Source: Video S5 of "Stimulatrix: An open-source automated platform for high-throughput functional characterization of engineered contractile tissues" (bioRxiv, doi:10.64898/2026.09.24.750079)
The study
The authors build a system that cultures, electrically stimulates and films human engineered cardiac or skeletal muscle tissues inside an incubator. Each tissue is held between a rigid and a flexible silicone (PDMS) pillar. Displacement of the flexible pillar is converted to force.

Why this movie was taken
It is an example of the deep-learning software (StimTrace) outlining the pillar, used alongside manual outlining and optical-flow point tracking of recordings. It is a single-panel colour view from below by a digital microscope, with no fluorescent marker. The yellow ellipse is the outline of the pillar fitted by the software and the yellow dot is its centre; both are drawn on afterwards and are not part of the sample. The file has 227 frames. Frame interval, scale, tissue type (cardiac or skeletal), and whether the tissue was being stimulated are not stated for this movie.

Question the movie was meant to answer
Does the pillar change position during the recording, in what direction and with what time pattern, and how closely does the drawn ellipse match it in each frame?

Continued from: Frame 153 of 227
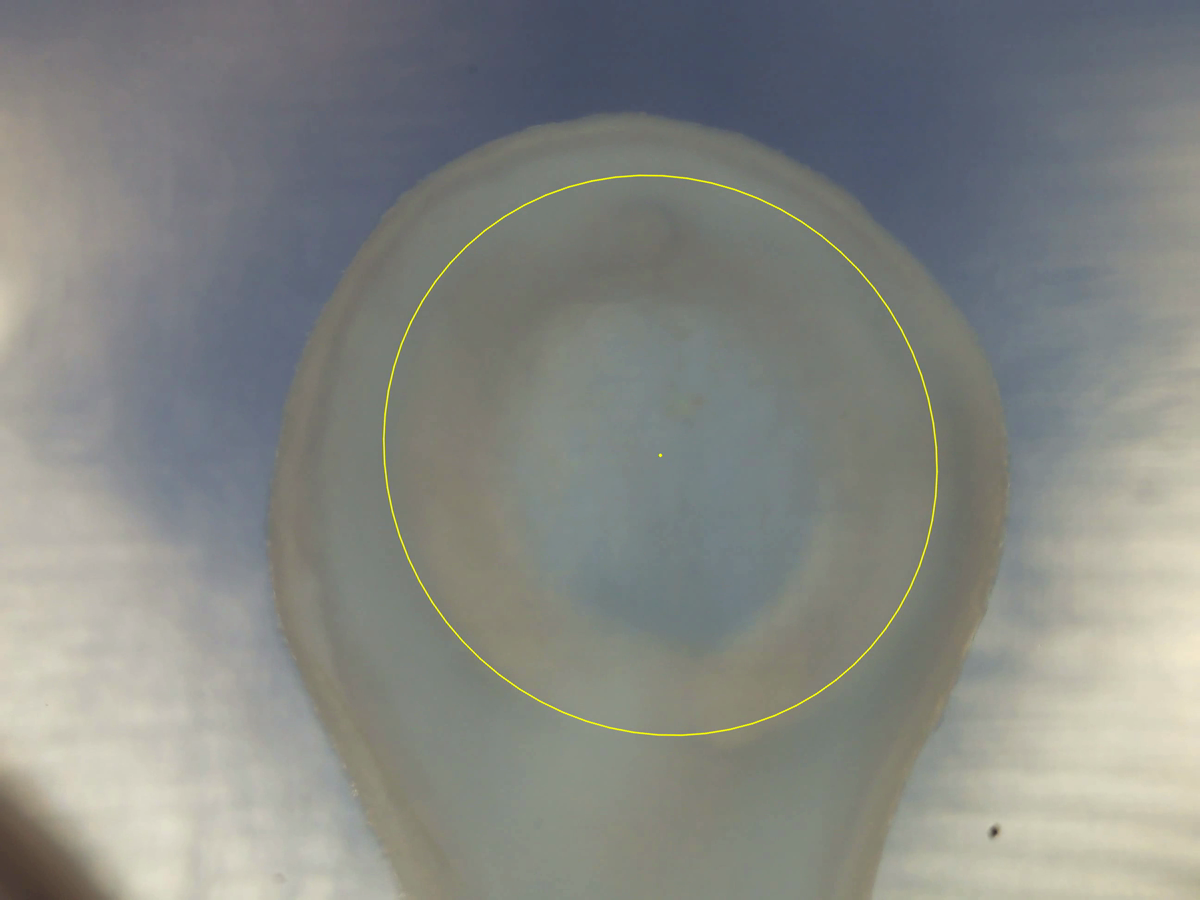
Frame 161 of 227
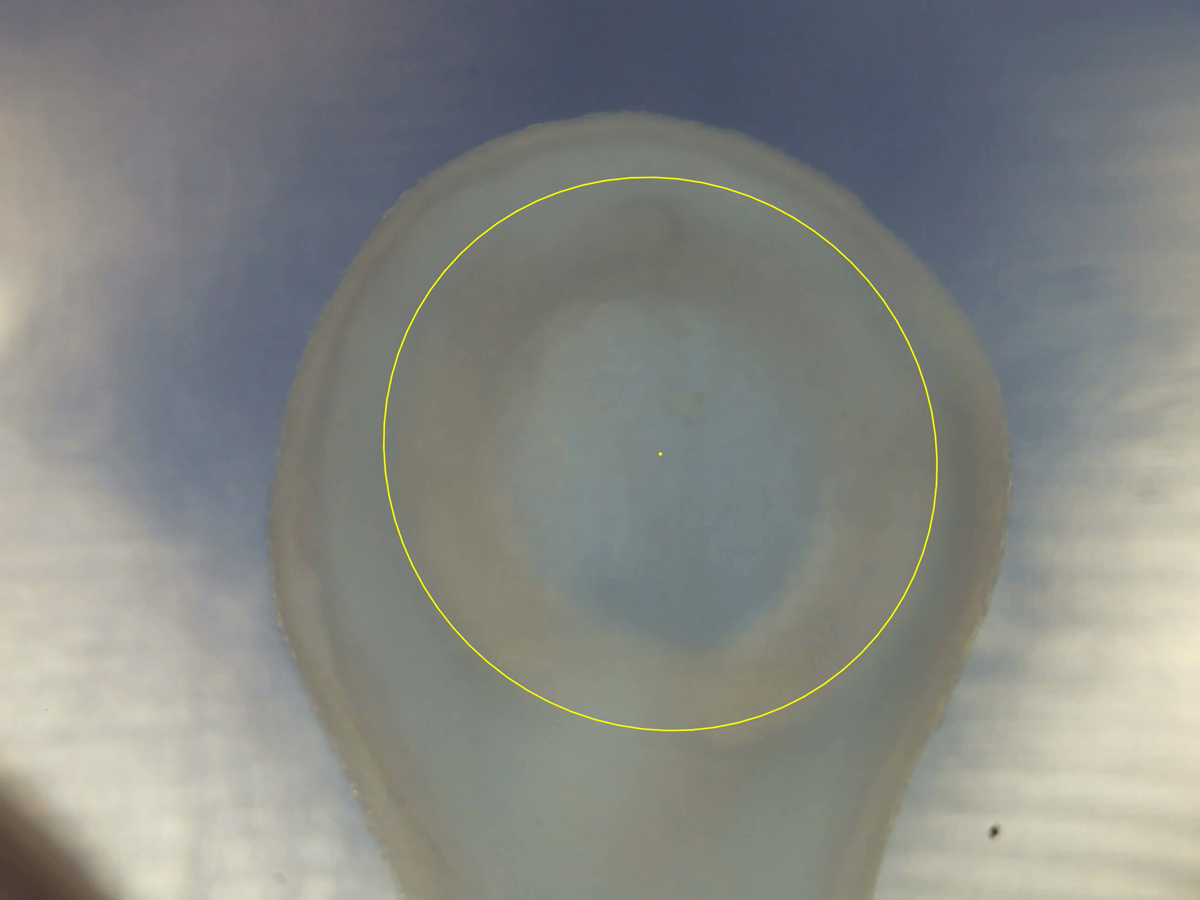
The muscle stays relaxed after its sixth twitch, with no new stroke through frame 161. Cap, the lower edge of the paler zone, the mark inside it and the fitted centre lie only about 0.2–0.3% of the ellipse's width farther from the band than at frame 153. This is near the noise, but all landmarks agree and it resembles the slow tail after the fourth twitch, so the last residual tension is probably fading as calcium is cleared, or the gel and silicone are creeping back. Passive tension and pillar recoil then balance again.

The quiet does not yet test the rhythm, because 22–23-frame spacing would put the next onset near frames 165–167 and its peak near 170–171.

The ellipse's length along the axis varies by about 1% while the pillar rests, so changes of that size during a stroke mean little, whereas the 2–3% shortenings at peak and early relaxation exceed it.

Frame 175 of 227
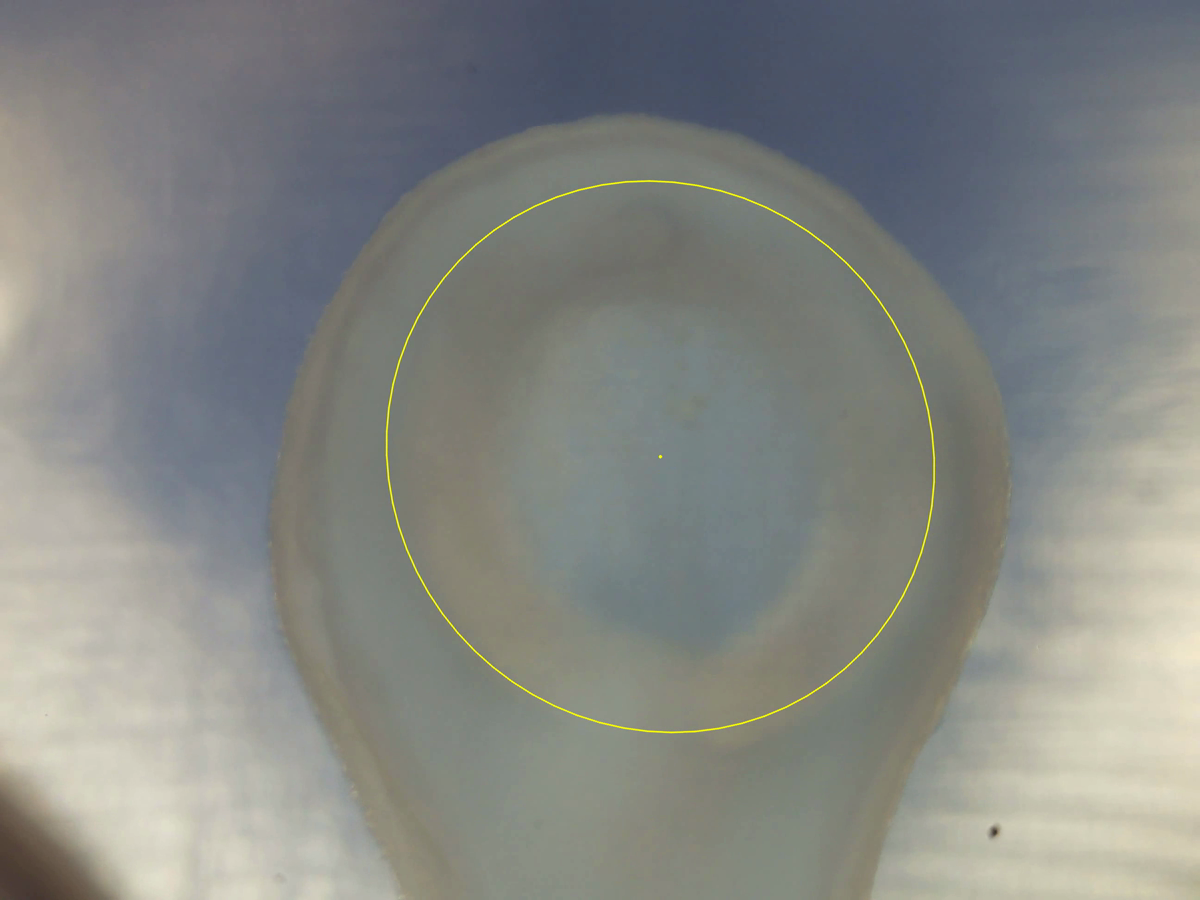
The muscle fires a seventh twitch on schedule, then relaxes nearly to rest. It stays quiet through frame 166, has pulled the pillar about 1.5% of the ellipse's width toward the band by frame 168, and reaches about 6.5–7% in frames 170–171. That onset and near-peak pull match the 22–23-frame spacing. Amplitude also matches earlier strokes, so calcium release and cross-bridge pull probably recover fully during each pause.

The pillar is about halfway back by frame 173 and within about 1% of rest by frame 175, as calcium clearance presumably lets recoil re-stretch the tissue.

Matching feet at frames 77, 123 and 168, with twitches between them, make the rhythm after the long gap steady. That gap, about 38 frames, is shorter than two cycles, so the rhythm's phase shifted. This weakens my suggestion of irregular beating, but a restarted stimulus, a reset spontaneous pacemaker or missing frames all remain possible.

The cap keeps within about 0.3% of the fitted centre at frame 170 but trails it by about 1% at frame 173, so its lag belongs mainly to relaxation.

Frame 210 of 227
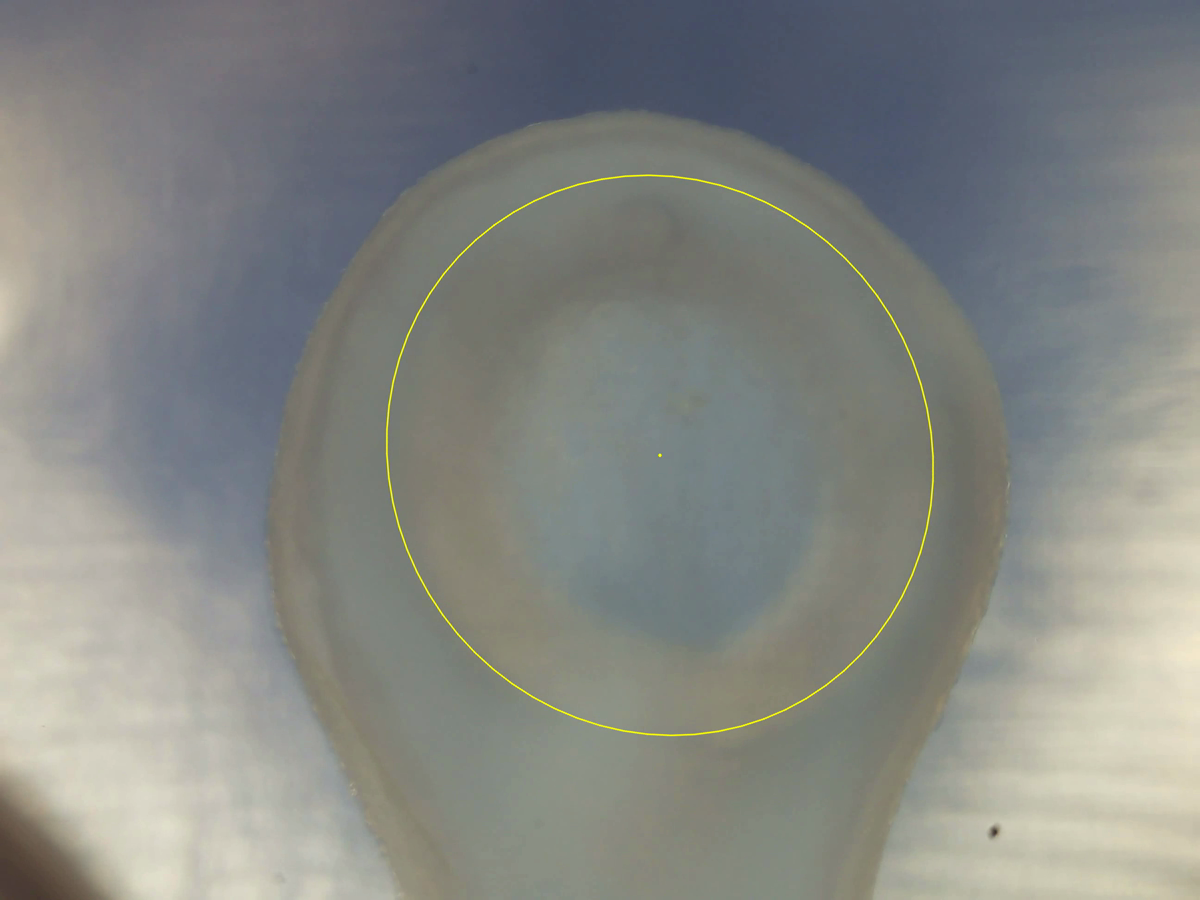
The muscle fires an eighth twitch on schedule and then returns to the same resting state, so neither its pull nor its baseline tension has visibly drifted. It is quiet at frame 188, has drawn the pillar about 2% of the ellipse's width toward the band by frame 191, and reaches 6.5–7% by frame 193. That is 23 frames after the matching stage of the seventh twitch, which extends the steady rhythm without revealing its source. Calcium handling is probably recovering fully between beats.

The pillar is more than halfway back by frame 196, nearly at rest by frame 199, and still from frames 202 to 210, again fitting calcium clearance followed by elastic recoil.

At frame 196 the fitted centre lies about 0.5% nearer rest than the mark inside the paler zone and about 1% nearer than the cap, the same ordering as in earlier relaxations. Since tissue landmarks show the gradient on their own, it is not simply the fit running ahead.

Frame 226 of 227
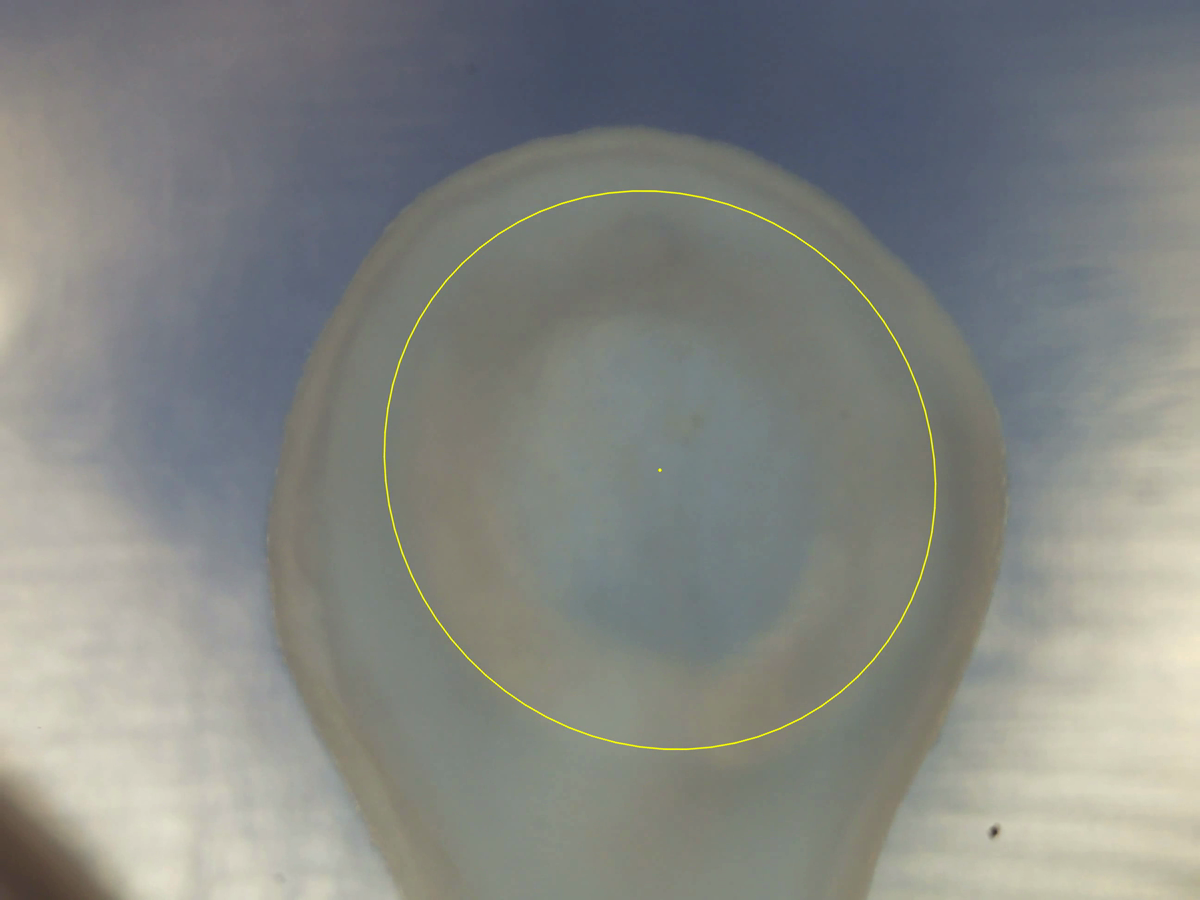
The muscle skips the twitch that its steady rhythm predicted, then starts a ninth. The eighth twitch's foot at frame 191 would place the next near frame 214, yet pillar and tissue stay at rest from frame 213 through frame 224, the cap within about 0.2% of the ellipse's width, too long and too still to hide even a stroke of a tenth of the usual strength. The pull begins in frame 225. By frame 226 cap, fitted centre, mark and lower edge of the paler zone have moved about 3–4% toward the band, while the background speck stays fixed. Calcium is probably rising again and cross-bridge pull exceeding the pillar's recoil; the peak is not yet visible.

The spacing is about 35 frames, so the rhythm that had been steady since the first long gap has broken again. Both long gaps fall short of two cycles, so dropped beats on a fixed clock fit poorly. A pacemaker that pauses and resets, irregular stimulation or missing frames remain possible.

The ellipse shows no shortening and the cap no lag behind the centre here, so neither accompanies this upstroke.

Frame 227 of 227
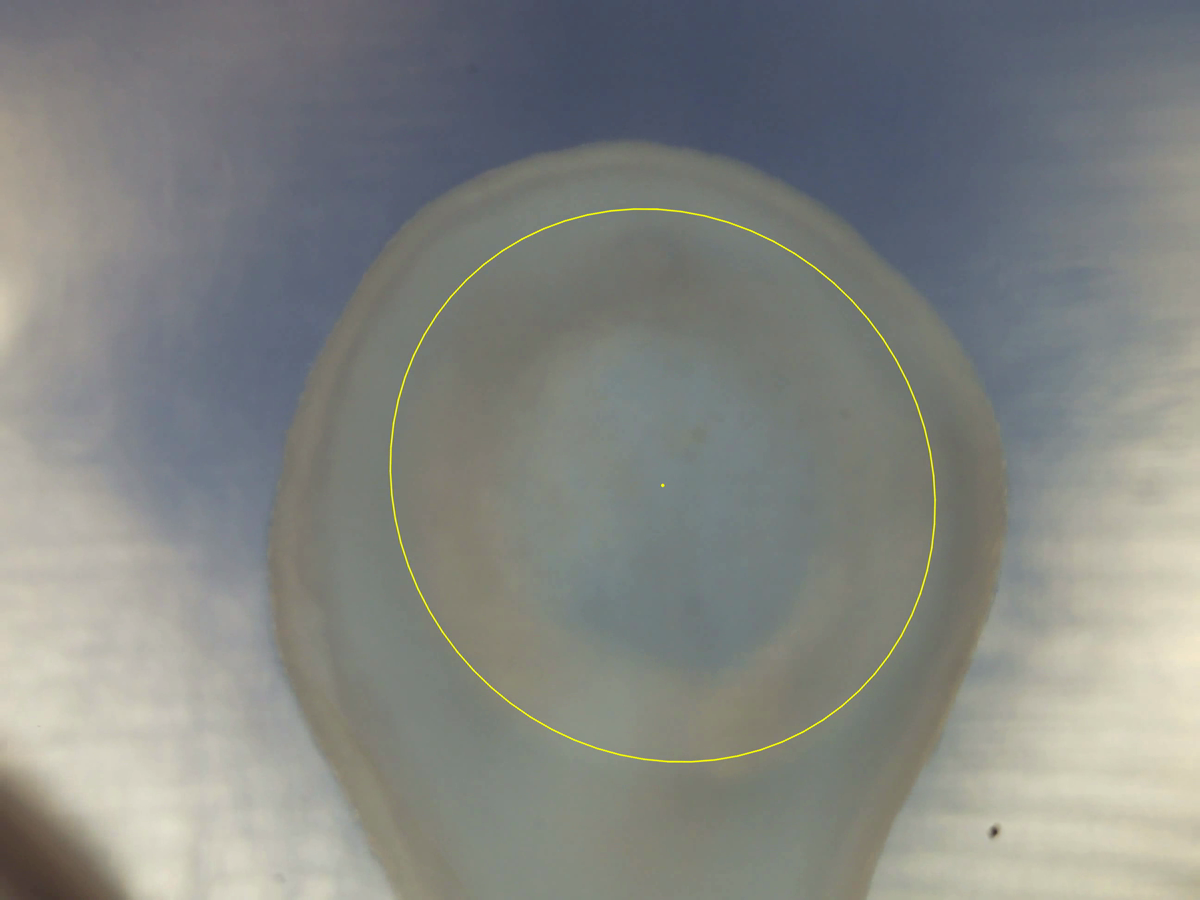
The muscle is still shortening in its ninth twitch as the recording ends. In this single frame the tissue draws the pillar nearly 3% of the ellipse's width further toward the band, to about 5.5% from rest. That step matches the fast upstrokes of earlier twitches, so calcium activation and cross-bridge recruitment are probably as brisk as before, despite the long pause. Earlier peaks reached 6–7%, so this one is probably near, but with no turnaround its final strength and relaxation stay unknown.

Cap, fitted centre and the mark inside the paler zone advance almost equally while the background speck stays fixed, so the fit follows real displacement to within about 1%. The ellipse shrinks about 1% both along and across the axis, which suggests fitting jitter more than tilt.

Overall, the pillar makes brief strokes along one axis from a stable resting position, eight complete and one unfinished. Their spacing is mostly 22–23 frames, with two longer gaps whose cause these frames cannot settle.

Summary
An engineered human muscle tissue grips a flexible silicone pillar, and its resting tension is balanced by the pillar's elastic recoil. In each twitch, calcium presumably rises in many cells nearly together, and sarcomere shortening pulls the pillar along the band's axis. As calcium is cleared and cross-bridges detach, recoil re-stretches the tissue. These molecular steps are known from other muscle and are not visible here.

The recording may open on the last tail of an earlier relaxation (frames 1–4). The first stroke starts in frame 16. The tissue completes eight twitches, peaking near frames 19–20, 42–43, 80–81, 103, 126, 148, 171 and 193; a ninth is still rising at frame 227. Each moves the pillar about 7% of the ellipse's width, rises in three to four frames and falls in about four, with a slow tail. Peaks are nearly identical and baseline returns each time, so no fatigue or lasting rise in tension is evident. Most twitches come 22–23 frames apart, but the second and eighth are followed by pauses of about 38 and 35 frames.

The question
The movie clearly answers whether, in what direction and in what pattern the pillar moves: brief strokes toward the band along one axis, each returning to rest. A fixed background speck excludes camera movement.

Fit quality is better answered for position than for outline. The centre follows tissue landmarks to within about 1–1.5%, worst during relaxation, and shows no resting drift. Manual ellipses on the same recording (Supplemental Video S7) give the same strokes but wander by up to about 2% at rest, and sit about 3% of a width away. The fitted outline jitters by about 0.5% (standard deviation) at rest, but is 1.5–3% short along the axis near the peak or early return of all eight twitches. Force, tissue type and trigger are not shown. Other 227-frame recordings in the paper's software video are listed as 11.3 s; if that holds here, the usual interval is about 1.1 s.

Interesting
1. Both long pauses last about 1.5–1.7 cycles, not two, and contain no stroke larger than a few percent of a normal twitch. A spontaneous pacemaker may have reset; another recording in the software video, analysed for cardiac metrics, also shows pauses of about 1.6 cycles. Irregular stimulation or lost frames are alternatives. The platform's interface shows 1 Hz pulses and 10 s recordings; 227 frames in 10 s would make the usual interval almost exactly 1 s, so pacing with frames lost cannot be excluded. The pauses are well supported; their cause is unknown. Timestamps and a stimulus log would decide.

2. The tissue moves as a gradient: parts nearer the band lead the cap, by an amount growing steadily along the axis to about 0.7–0.8 frame. This probably explains the cap's lag and part of the ellipse's shortening. Row-by-row camera readout predicts such a steady gradient, so it is the likeliest cause; tissue stretch or slip around the post remains possible. If it is readout, timing-based measures depend on where a point lies in the image. Rotating the camera by 180° would test it.

3. A dark, blurred structure outside this tissue shifts its edge toward the tissue with every measurable twitch, by about 2–3% of the ellipse's width, while nearby background brightness stays almost constant. This is local displacement or a moving shadow, not an exposure change. It peaks within about a frame of the tissue. A neighbouring tissue or a coupled part of the mount could do this; its identity is unknown. A wider view, with stimulation on and off, would test it.

